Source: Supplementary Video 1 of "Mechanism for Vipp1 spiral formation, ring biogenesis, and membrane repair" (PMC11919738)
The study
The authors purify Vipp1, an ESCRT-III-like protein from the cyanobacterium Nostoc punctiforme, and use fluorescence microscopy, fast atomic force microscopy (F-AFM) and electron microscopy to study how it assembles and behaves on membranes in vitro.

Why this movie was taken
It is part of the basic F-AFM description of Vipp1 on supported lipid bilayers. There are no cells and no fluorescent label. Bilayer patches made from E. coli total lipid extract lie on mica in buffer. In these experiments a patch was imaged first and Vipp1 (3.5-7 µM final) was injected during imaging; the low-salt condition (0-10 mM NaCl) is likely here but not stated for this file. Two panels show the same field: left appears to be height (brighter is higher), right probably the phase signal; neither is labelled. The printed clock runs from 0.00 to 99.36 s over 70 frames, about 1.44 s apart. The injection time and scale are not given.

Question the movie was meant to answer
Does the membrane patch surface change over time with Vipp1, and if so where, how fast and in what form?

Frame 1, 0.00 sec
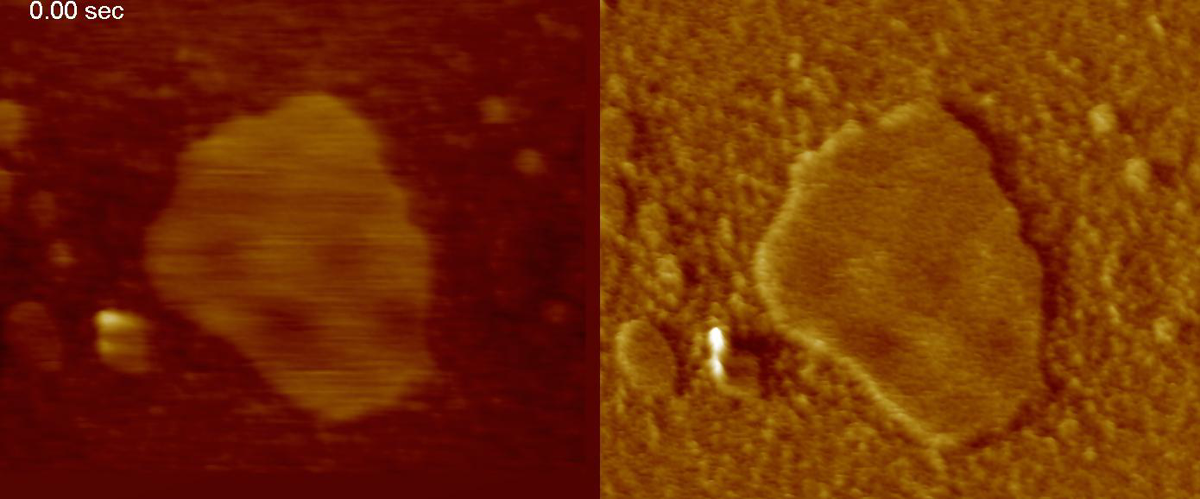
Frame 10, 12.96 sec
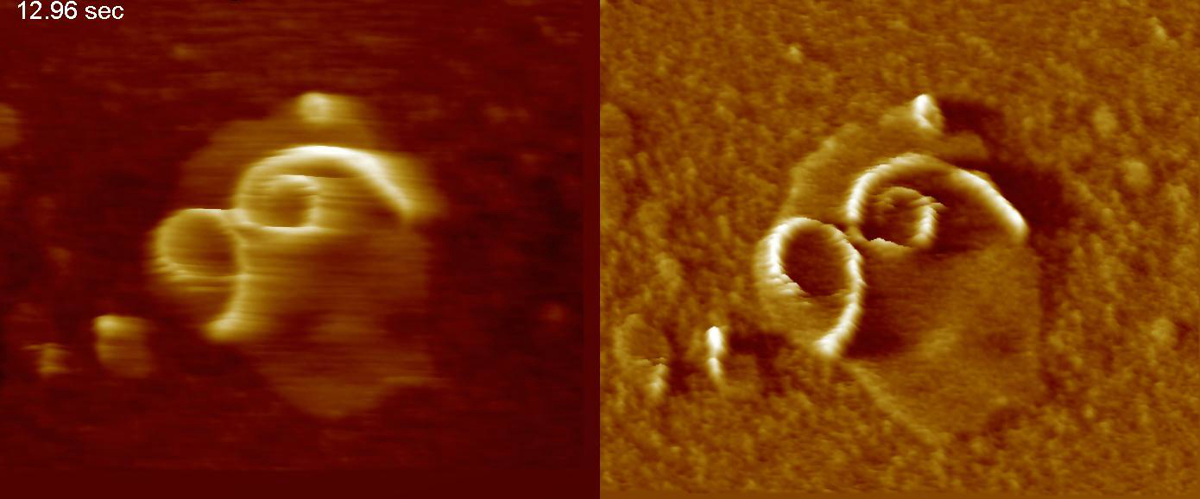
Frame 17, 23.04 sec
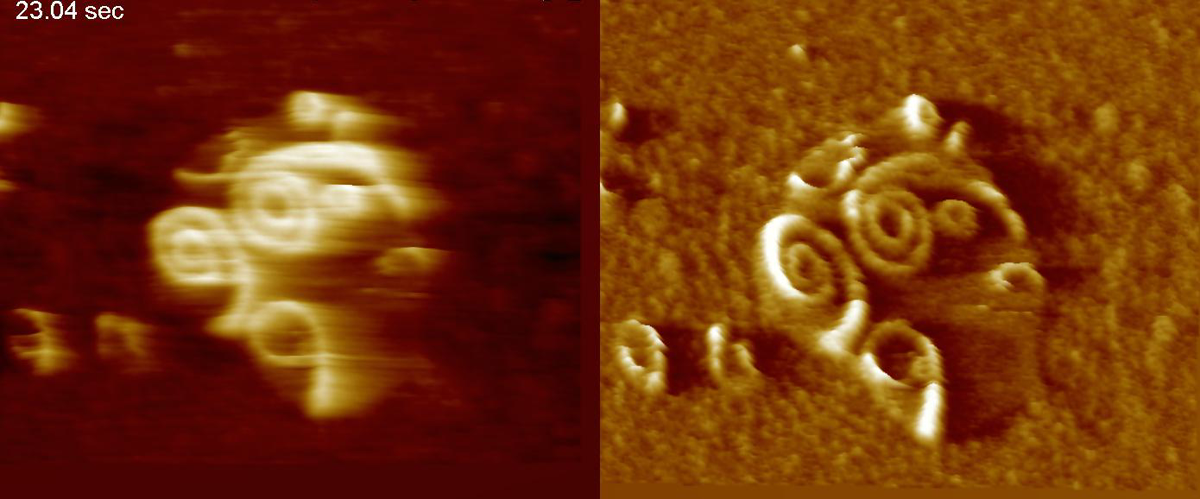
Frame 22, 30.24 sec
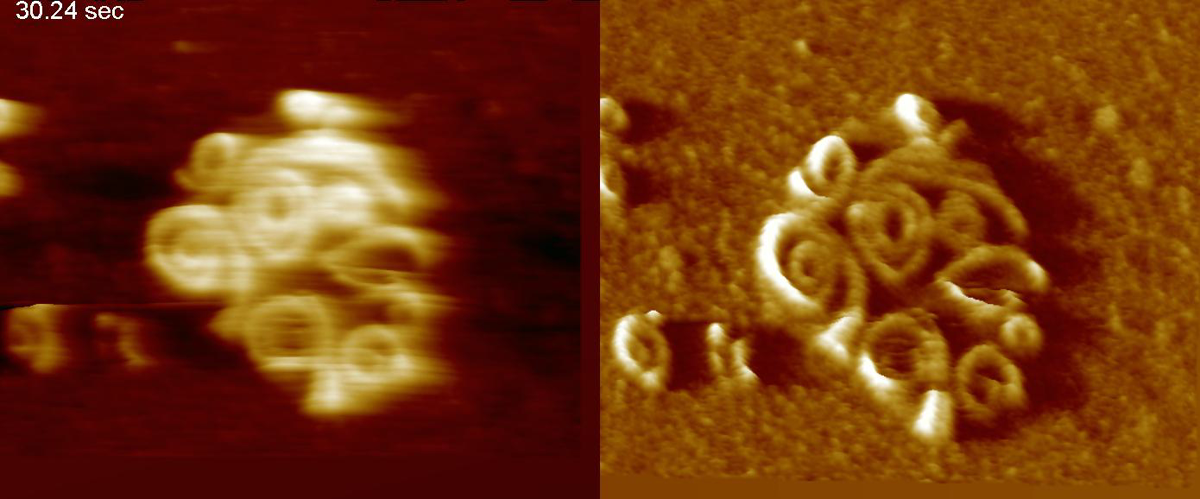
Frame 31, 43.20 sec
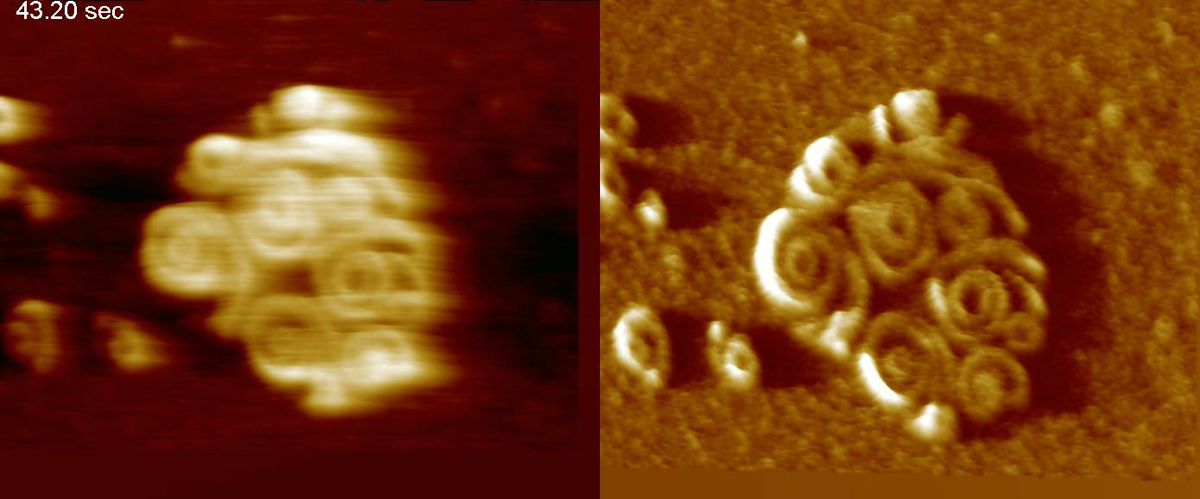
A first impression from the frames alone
Every traceable Vipp1 spiral winds inward with the same handedness. Seen: followed from the rim foot to the inner end, each of the five filaments turns counterclockwise in the displayed orientation. The first runs from its foot across the top and down the far side (frames 6-12). The second and third rise from their feet, bend over and descend (frames 6-12 and 14-17). The upper-flank filament enters from the opposite side, runs inward, turns up and curls back (frames 16-22). The last large coil arches over and curls under (frames 22-28). The notes describe built-in curvature but not handedness. Established: a chiral subunit that binds membrane by one face can form a polymer that bends only one way in the plane. Inference: Vipp1 filaments present a fixed face to the bilayer, and the rim-attached end may always be the same structural end, so growth could be polar. Filaments start from different sides of the patch, so a constant sideways push by the tip is a poor explanation. A scan bias is not excluded, and five is a small sample.

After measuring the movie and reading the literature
Vipp1 spirals all curl anticlockwise, as already published
All six Vipp1 filaments in this movie that can be followed from the edge of the membrane patch to the tip wind inward anticlockwise, as do the three that could be traced in two other movies, and the source paper already says that the filaments curl anticlockwise.

Two deciding tests cannot be run: the scan was not rotated, and the files do not show whether images are mirrored. So the hand is 'as displayed', and its cause is inferred.

The reader's observation holds. In the phase panel, all five named filaments can be followed from their foot at the patch rim to the tip, and each turns anticlockwise. A sixth, the small lower-right coil, does the same: 6 of 6. Ridge traces gave 160 to 430 degrees of anticlockwise turning. In Videos 2 and 3 the three filaments that could be traced while curling turn the same way, by 112, 155 and 174 degrees: 9 of 9 overall. Waypoints were set by eye, so these traces are not blind.

Some measurements did not help. A waypoint-free slope index agreed firmly for 4 of 10 coils, was undecided for five and had the wrong sign for the young lower-tip arc. One Video 2 filament was straight and one trace failed. Packed coils and closed rings, including those in Fig. 4, could not be scored. By eye, figure and source-image filaments that lead into spirals share the hand, but these were not counted. I found no clockwise wild-type spiral.

The likely cause is a chiral filament that binds the bilayer by one face and bends to one side. Constant drag by the tip is a poor rival, because filaments start from different sides and the hand holds at other scan rates, but it is not excluded. That the same structural end always stays at the rim is a further, untested step. One truncated-Vipp1 sheet bends to the same side at both ends, which fits one sign of curvature but also shows that both ends can curl.

None of this is a new observation. The source paper states that Vipp1 filaments 'curled anticlockwise', citing this video and Video 2, and a reviewer repeats it. This movie is Extended Data Fig. 1a, and its left spiral is Fig. 3a. The structural inference has a close precedent in Snf7, where doublets of a single handedness were taken to show one membrane-binding face. What is left as new is a count and a polarity idea that these data do not prove. The finding is real, already reported, and scores low.

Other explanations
1) Scan or tip drag bias: about 7%. Against: feet lie on several flanks with different initial growth directions, and the hand holds in panels taken at other scan rates. For: ragged tips show tip interaction or growth within a frame. The deciding test, rotating the scan, cannot be run here. 2) Mirrored display: could flip the absolute hand everywhere but not create uniformity; not testable from these files. 3) Chance: p about 0.03 for 6 of 6 and 0.004 for 9 of 9, non-blind and not fully independent. 4) Neighbour or rim geometry steering the bend: about 5-10%; the first filaments bend on open membrane (frames 6-10), but later ones are crowded. 5) Both ends can grow but one is favoured at the rim: compatible and not separated from strict polarity.

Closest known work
PMC11919738 (source, opened): same movie, same statement of anticlockwise curling; no count or polarity argument in the passages read. PMC9023468 (Snf7, opened): all doublets kept the sign of in-plane curvature, double-ended filaments formed only C-shaped doublets of unique handedness, and the authors infer one membrane-binding face; same inference for a eukaryotic homologue, but not Vipp1 or rim-started growth. PMC11919686 (Vipp1 membrane cryo-EM, opened): keyword matches concern spiralling ribbons and map handedness, with no in-plane winding sense. PMC5979038 and PMC10709145 (FtsZ, not opened, abstracts): chiral assemblies of filaments on flat bilayers; treadmilling, different protein. Left as new: only a per-filament count and the untested polarity inference.

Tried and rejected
Polar-slope index rejected as a blanket test: right on synthetic and well-developed spirals, but undecided or wrong for 6 of 10 coils. Frame-17 lower-tip trace short-circuited and was replaced. Video 2 lower-right trace crossed two objects and was dropped; the straight Video 2 filament (+9 deg) is not scored. In my first version I counted the Video 2 lower-right coil as a repeat; withdrawn. Searched three movies and the figures for a clockwise wild-type spiral followable from foot to tip and found none. The truncated sheet curling at both ends is not a counterexample, because both ends bend to the same side.

